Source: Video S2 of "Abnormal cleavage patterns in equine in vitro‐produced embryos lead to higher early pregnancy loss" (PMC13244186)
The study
The authors look back at time-lapse recordings of horse embryos produced in vitro for a clinical programme. Oocytes were collected from mares, matured in vitro, injected with frozen-thawed stallion sperm (ICSI) and cultured one per 25 µL droplet under oil. They score the first mitotic division and time to vitrification, and compare these with embryo development and pregnancy after transfer.

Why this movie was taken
To show examples of first-division classes used in the scoring. Images come from a MIRI TL time-lapse incubator (38.2°C, 5.8% CO2, 5% O2). They are greyscale transmitted-light views with no fluorescent marker; no treatments are compared. The laboratory logo is at top left, and a clock in hours is at bottom right (12.2 h in the first frame, 24.9 h in the last; probably hours after injection, not stated). A class name ("Explosive") is printed at lower left in the last frame. The movie probably joins clips of more than one embryo, so the clock may restart. Frame interval and scale are not given; about half the frames are repeats.

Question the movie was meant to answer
How does each zygote go through its first division, and what does it look like before, during and after?

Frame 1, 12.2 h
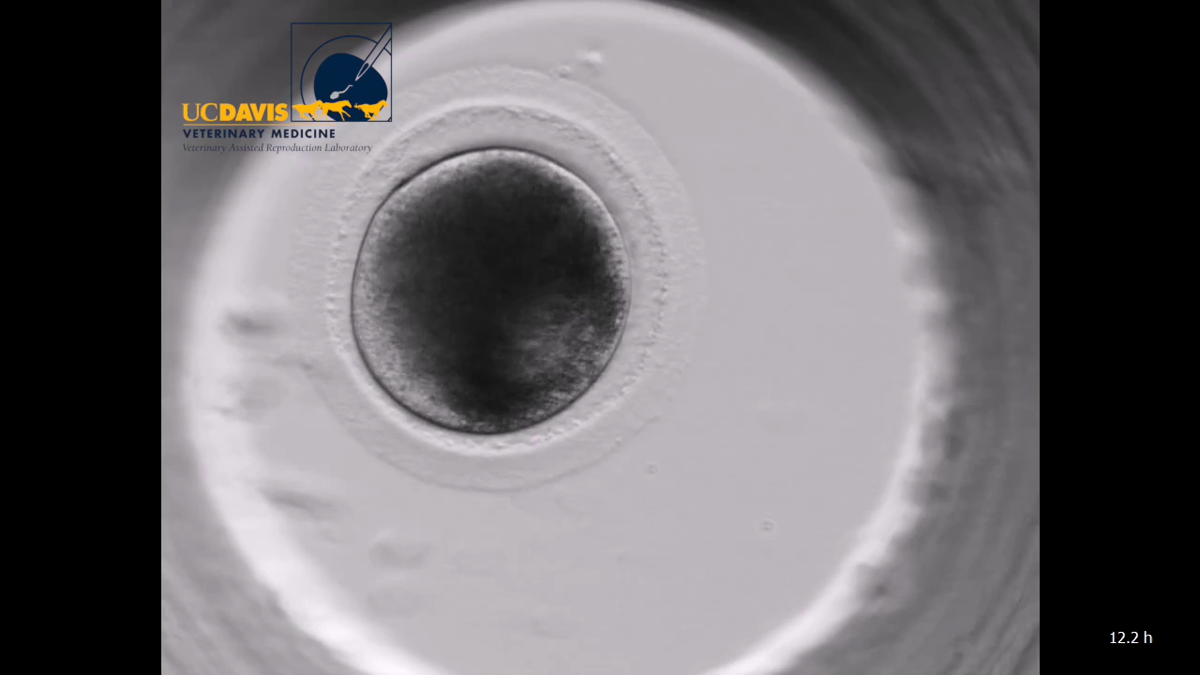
This is a one-cell horse embryo, most likely a zygote made by placing a single sperm directly into a mature oocyte. It still holds one rounded, undivided cytoplasm with no cleavage furrow at 12.2 h. Horse eggs are rich in lipid droplets, which scatter and absorb transmitted light. That explains the nearly opaque interior, and why pronuclei cannot be made out. The lipid is unevenly distributed: the cortex is a thin, clearer rim, and one side of the cell holds a paler, granular region. That region may be lipid-poor cytoplasm, perhaps displaced by pronuclei or a forming spindle, but this frame cannot show which. Clear layers surround the cell, including the zona pellucida, the glycoprotein shell that will hold the daughter cells together; where zona ends and any space or outer coat begins is uncertain here.

In mammalian zygotes generally, sperm entry releases the egg from meiotic arrest, maternal and paternal pronuclei form and replicate DNA, and a spindle then separates the chromosomes while an actomyosin ring cuts the cell in two. Stored maternal RNA and protein drive most of this. The recording asks whether that first cut is orderly, because spindle or cortical faults can yield uneven cells, fragments or more than two cells. For now the zygote appears to be in interphase or approaching mitosis.

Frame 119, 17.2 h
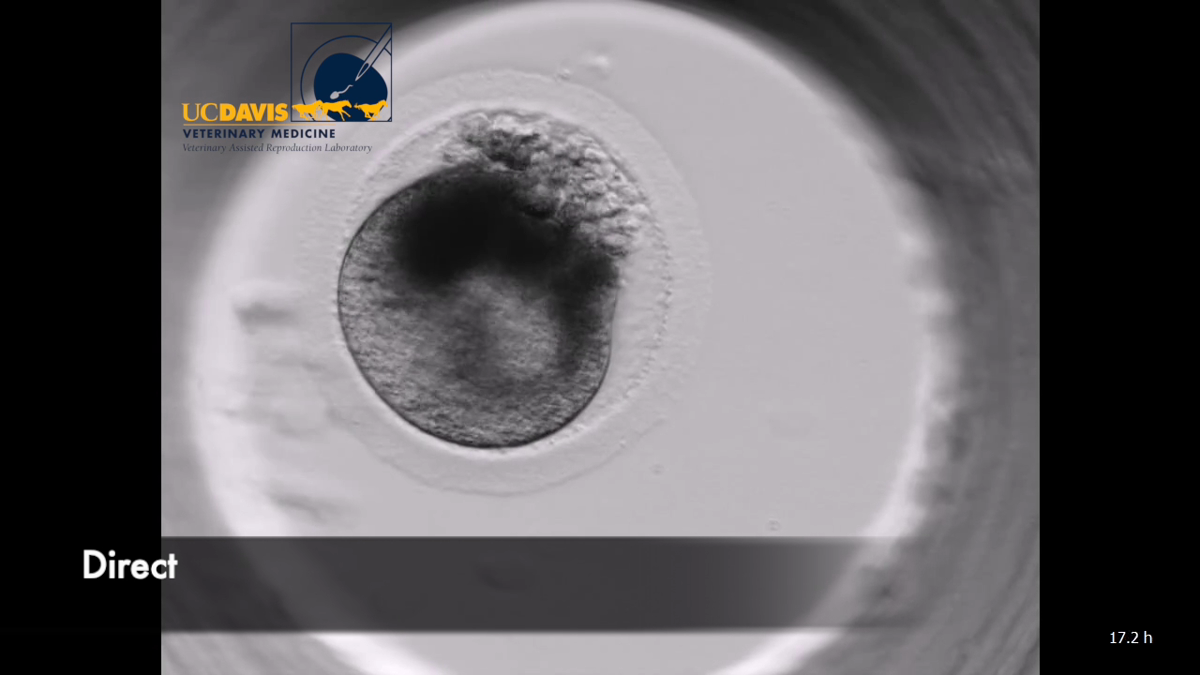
The zygote is polarising its cytoplasm and shedding part of it before it divides. By about 13 h one side of the cell flattens away from the zona. Blebs erupt there at about 13.6 h and spread over the flanks, and by 17.2 h they have built up into a packed mass of vesicles in the perivitelline space. Meanwhile the dark lipid gathers into a cap beneath the shedding site, and the opposite side clears to granular cytoplasm. This probably reflects actomyosin contraction of the cortex, with cytoskeletal transport or flow sorting the organelles.

The zygote filmed in the same study as its example of normal two-cell division also sheds vesicles beside its lipid hours before it cleaves, so shedding need not mean degeneration; its function is unsettled. Most vesicles are paler than the cap, but a dark plume is drawn out of the cap among them from about 14.6 h, so some lipid-rich cytoplasm is probably extruded too.

A pale rounded zone now beside the cap could be the pronuclear or spindle region, but no nuclear outline confirms it. No furrow is visible: "Direct" names the coming division, in human embryos usually one cell to three or more.

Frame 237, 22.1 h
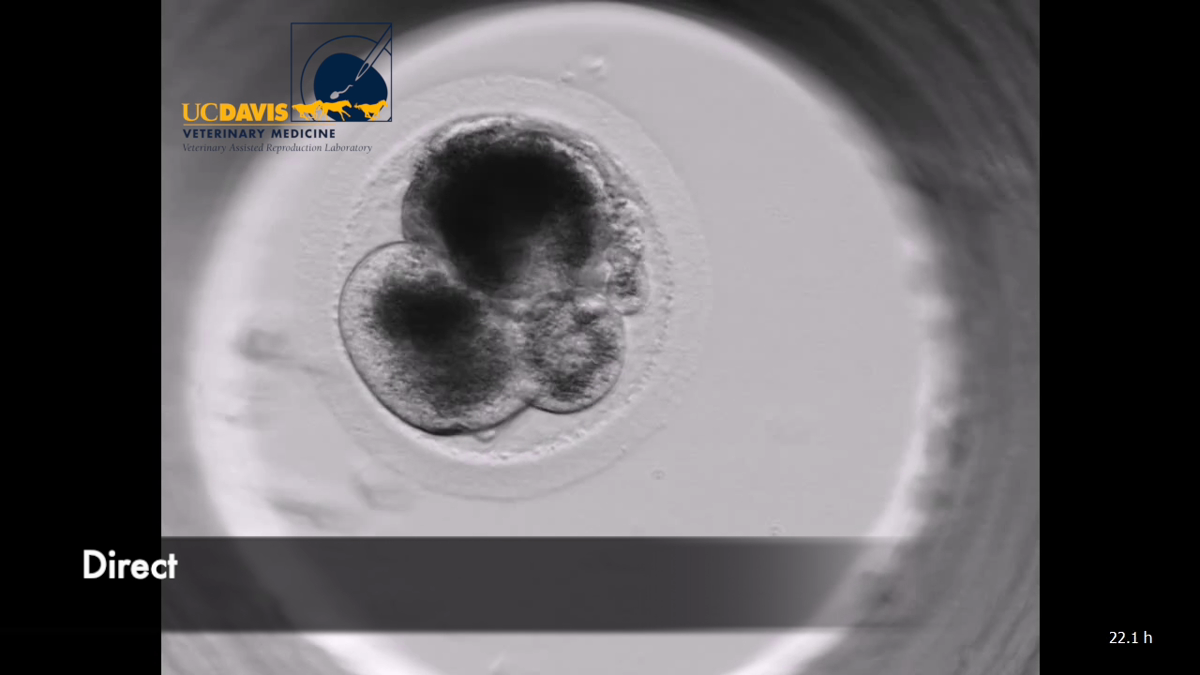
The zygote divides into what look like three unequal cells, with no rounded two-cell stage between. First it rounds up, and its pale central zone fades, almost gone by 19.6 h. This fits pronuclear breakdown and entry into mitosis, strengthening the earlier pronuclear guess: in the study's normal example a similar zone also fades shortly before the furrow. Lipid moving across the zone could still hide it.

The cortex buckles at about 20.2 h and is notched at several places by 20.4 h. One furrow leads, setting the second lobe apart by about 20.7 h; the smallest lobe then separates from the largest between about 21.1 and 21.7 h. All are smoother by 22.1 h as cortical contraction probably relaxes. So short an interval leaves little room for two successive cell cycles. In cattle, such divisions can follow a tripolar or extra spindle, and some resulting blastomeres hold no nuclear DNA (PMC9528162). No spindle is visible here.

The largest cell inherits most of the lipid cap and expands into the vesicle-filled space, pressing the extruded material against the zona. The smallest is lipid-poor; without a confirmed nucleus, it could be a large anucleate fragment.

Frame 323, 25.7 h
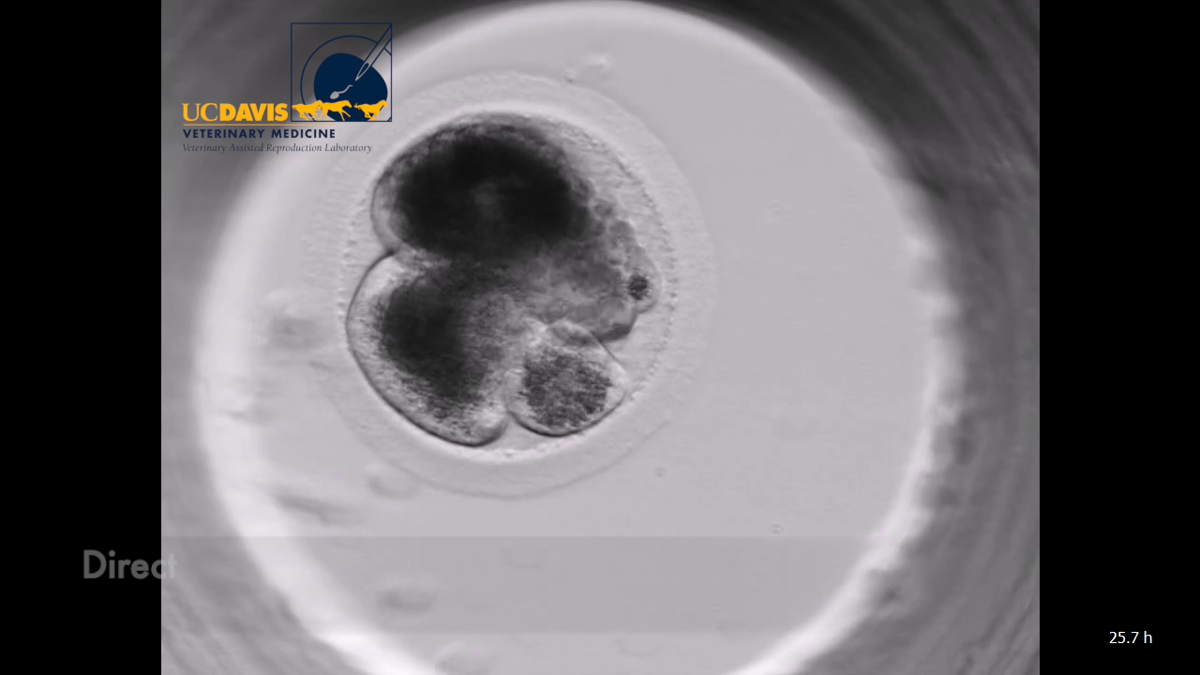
The embryo has finished its first cut and is reorganising its cytoplasm, with no completed new division up to 25.7 h. The three main lobes persist while the cleft between the second and smallest deepens, so separation continues slowly after the fast furrowing.

Each lobe rearranges differently. In the second cell, paler cytoplasm collects on the inner side and the lipid keeps to the outer side, a small shift that becomes plain only near the end. In the largest cell the lipid does not move outward overall; its crescent closes around paler cytoplasm, leaving a faint pale spot within the lipid from about 24.8 h. In the smallest, granules first ring a pale centre, then fill it as a central clump inside a clear cortex.

Microtubule-based transport around reforming nuclei or spindle remnants probably drives this. In the study's normal example a pale zone framed by lipid also appears in one of the two daughters within about two hours of cleavage, so the spot could mark a nucleus, but no outline confirms it, and whether the smallest cell is nucleated remains open.

Smooth, pale cytoplasm now fills the space beside the extruded vesicles. It may be a lobe of the largest cell or a separate anucleate fragment, so the exact cell count is uncertain.

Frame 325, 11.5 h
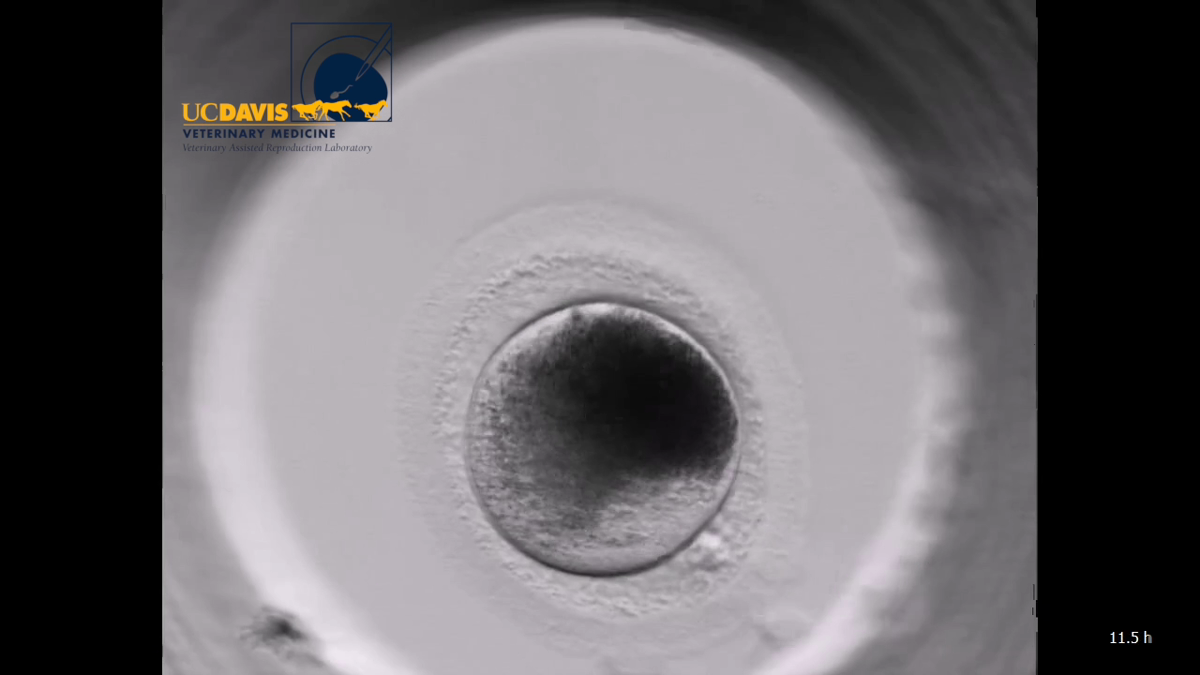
The recording now moves to a second embryo, as the clock's return to 11.5 h and the single undivided cell show; nothing here continues the three-lobed embryo, whose later fate is not shown. This zygote is probably still in interphase: its cortex is smooth and round, with no furrow or active blebbing, and no pronuclei can be made out through the lipid.

Its cytoplasm is already strongly polarised, with dense lipid packed against one side and granular, lipid-poor cytoplasm opposite. The first embryo's lipid cap formed as it shed vesicles, so a cap beneath a smooth surface suggests that sorting lipid does not require large-scale shedding at the same time. Cytoskeletal transport, or an asymmetry inherited from the oocyte, could explain it.

A small pale cluster lies outside the cell, beside the lipid-poor cytoplasm near the cap's edge. It could be polar body material or a little early extrusion; this frame cannot distinguish them.

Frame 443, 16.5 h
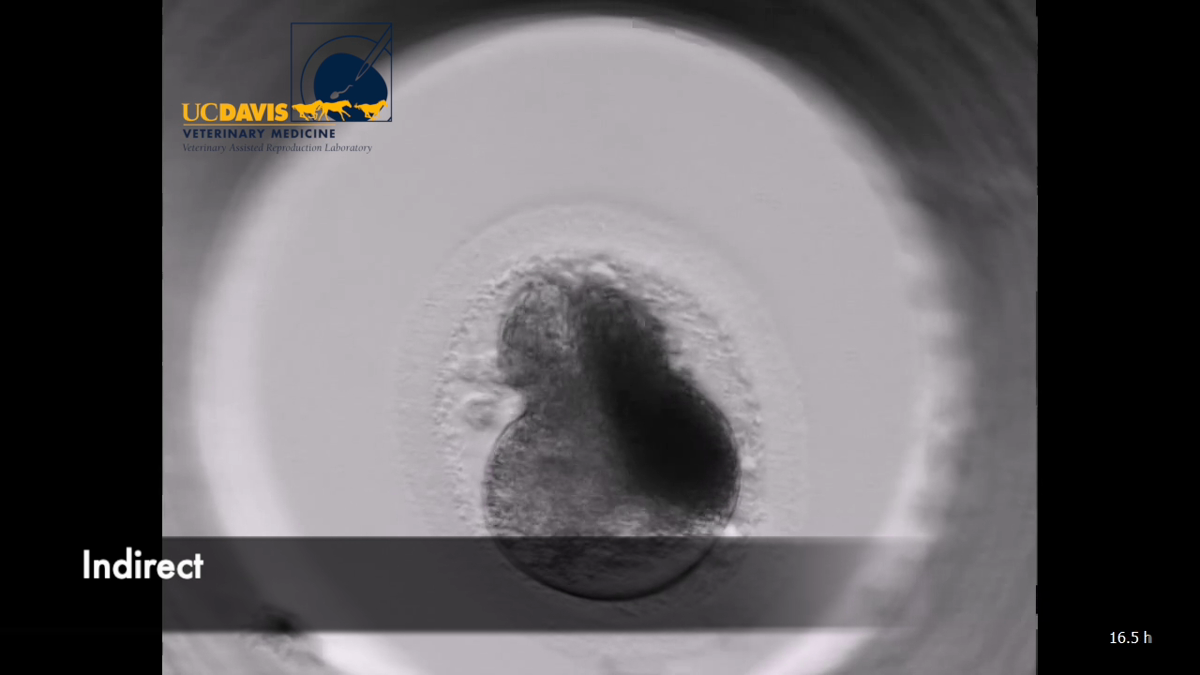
The second zygote breaks its smooth symmetry and constricts, setting a large lobe of its cytoplasm apart from the main body without clearly dividing. Its cortex stays round through 13.2 h, flattens and bulges unevenly by 14.0 h and ruffles by 14.9 h. A waist then forms by 15.6 h and deepens by 16.5 h, mostly on the lipid-poor side. Cortical actomyosin contraction probably squeezes cytoplasm through this waist, as the main body narrows while the lobe grows.

Lipid now runs from the cap through the waist into the lobe, beside paler cytoplasm, so the two parts still appear connected. This could be extrusion of a large fragment, an unequal cleavage furrow or a contraction without chromosome separation. The slow onset, over more than an hour, is unlike the first embryo's fast furrowing, but ruffling does not help to choose: the study's normal example also ruffles as it divides in two. Small vesicles lie outside the notch.

The cap was present before this activity, supporting lipid sorting ahead of shedding. Unlike the first embryo's mostly pale vesicles, this lobe clearly carries lipid. "Indirect" is the scoring class, undefined here; no spindle or nuclei are visible.

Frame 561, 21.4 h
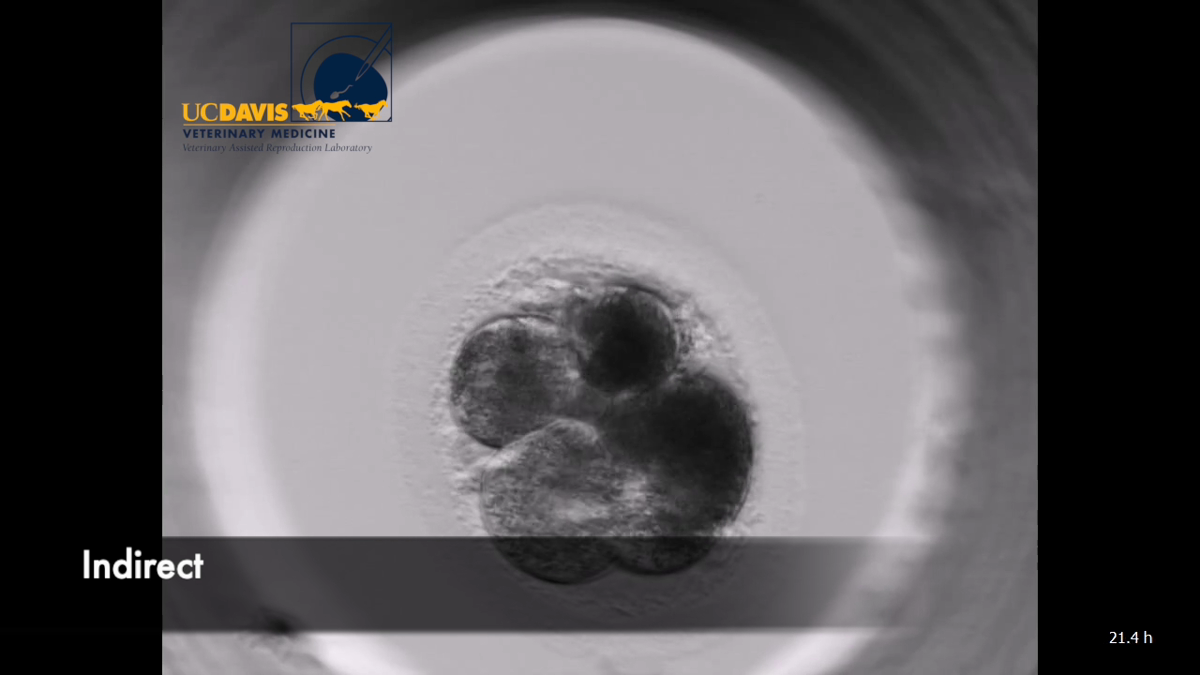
The zygote reverses its first constriction, then cleaves into about four unequal lobes. The waist deepens until 18.0 h, but by 18.9 h the lobe has been reabsorbed and the cell is one smooth ovoid. Cytoplasmic continuity must therefore have persisted, or the parts refused. Most of the lobe was not shed, although small vesicles remain outside. It was either a pseudofurrow, from cortical contraction without chromosome separation, or a cytokinesis that failed. Cattle zygotes occasionally show a similar "reverse cleavage", in which completed daughters fuse again (PMC10036495).

The smooth stage lasts about 40 minutes and probably reflects cortical relaxation or mitotic rounding. From about 19.6 h the cortex ruffles and notches cut in from several sides. One pair spans the cell near the first waist, slightly closer to the main body, so the second division may reuse a cortical or spindle cue left by the first. Rounded lobes are distinct by 21.4 h. So rapid a return leaves little time for another DNA replication, favouring one mitosis with a multipolar spindle or disordered cortical furrowing, though no spindle is visible.

Lipid is split unequally: two lobes are dense, including the smallest, and two are paler. Without visible nuclei, some may be fragments, and the central junctions may still be open.

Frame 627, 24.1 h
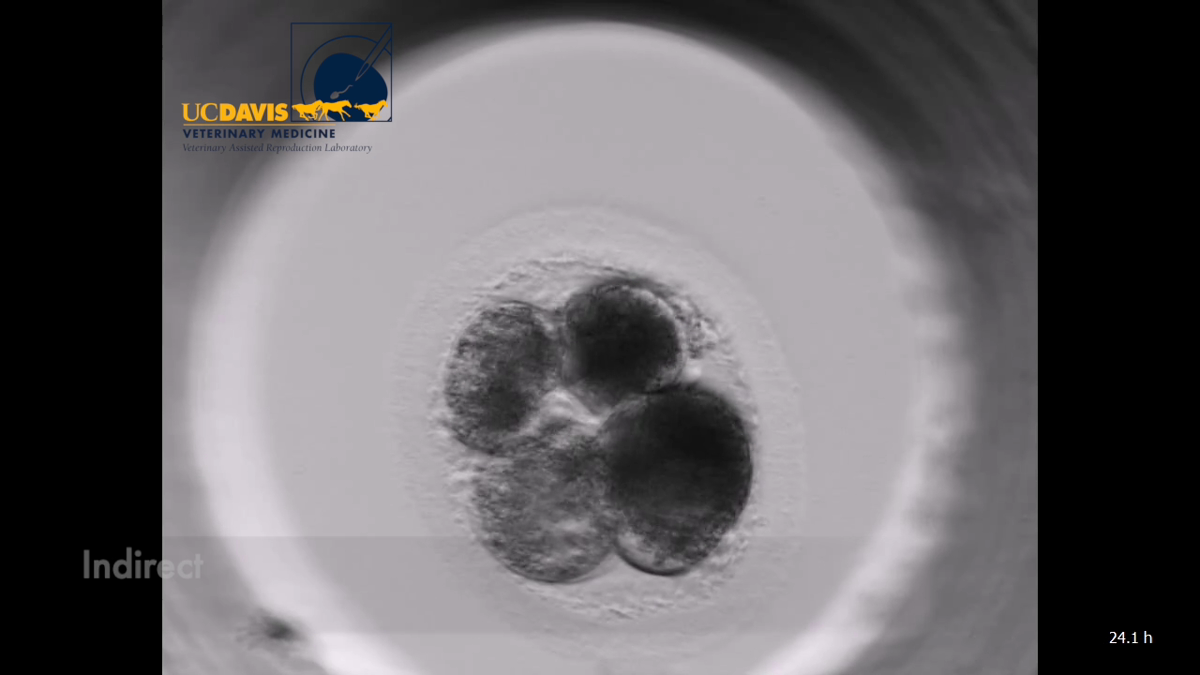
The embryo now holds its division: all four lobes persist to 24.1 h, with no reabsorption like the first constriction and no clear new cleavage. The inner surfaces pull apart while the outer contacts remain. A clear gap, probably filled with fluid, opens at the centre from about 22.6 h and reaches nearly its final size by 23.7 h, where the pale lobes had met the dense ones. This weakens my suggestion of open central junctions, although narrow bridges could remain out of focus. Late furrow closure and cortical rounding, with little cell adhesion yet, probably drive the separation.

The cytoplasm also rearranges. Lipid leaves a clear crescent at the outer edge of the largest dense lobe and a paler rim on the smallest, while dark granules gather toward the inner side of the paler pair. In the first embryo's second cell it was the inner side that cleared, so the direction of lipid movement is not fixed. Cytoskeletal reorganisation after mitosis is a likely cause, but no nuclei are visible, so which lobes are true blastomeres stays open.

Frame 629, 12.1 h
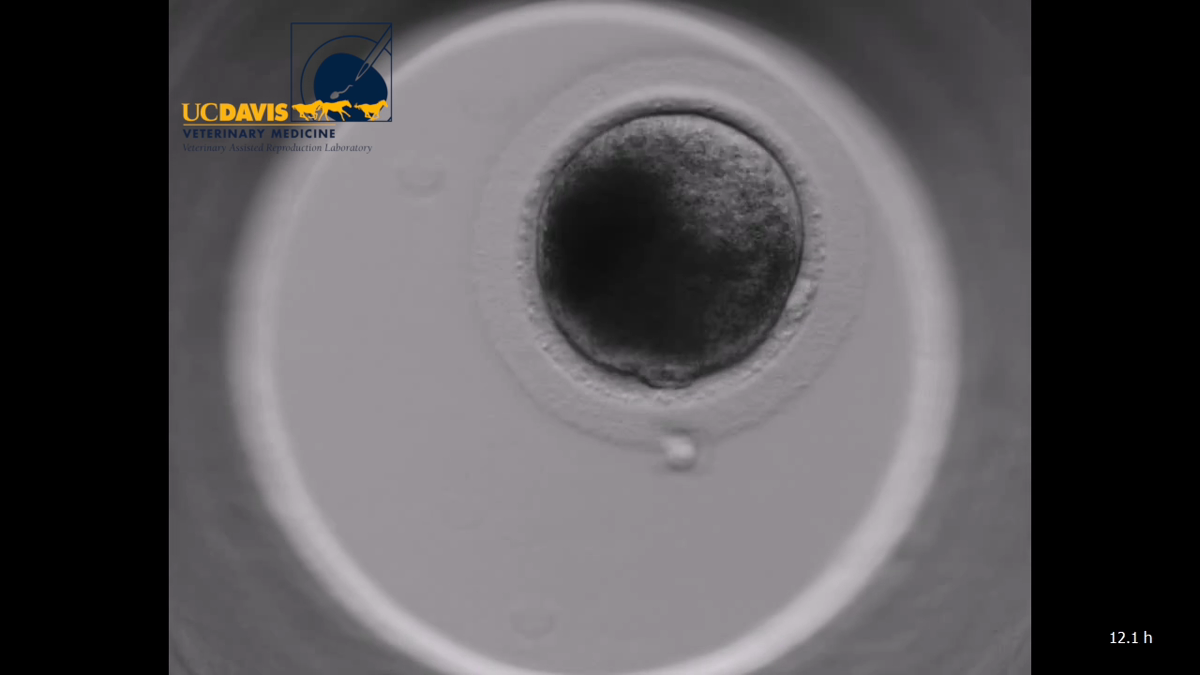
A third zygote now appears, still one undivided cell at 12.1 h; the clock's return shows that the four-lobed embryo's later fate is not recorded. Like the second zygote, it has already polarised its cytoplasm before cleaving: dense lipid fills one side and grades into granular, lipid-poor cytoplasm opposite. All three embryos have shown this sorting before division, so here it seems to be a common feature that does not by itself predict how the cell will divide.

The cortex is taut and round except at one spot near the lipid mass, where a small, shallow bump holds clear, granular cytoplasm. It could be an early bleb, a polar body pressed against the cell, or a mark left near the injection site; one frame cannot decide. Another small pale cluster beside the cell, on the lipid-poor side, is also a polar body candidate. No furrow or pronuclear outline is visible, so the zygote is probably still in interphase.

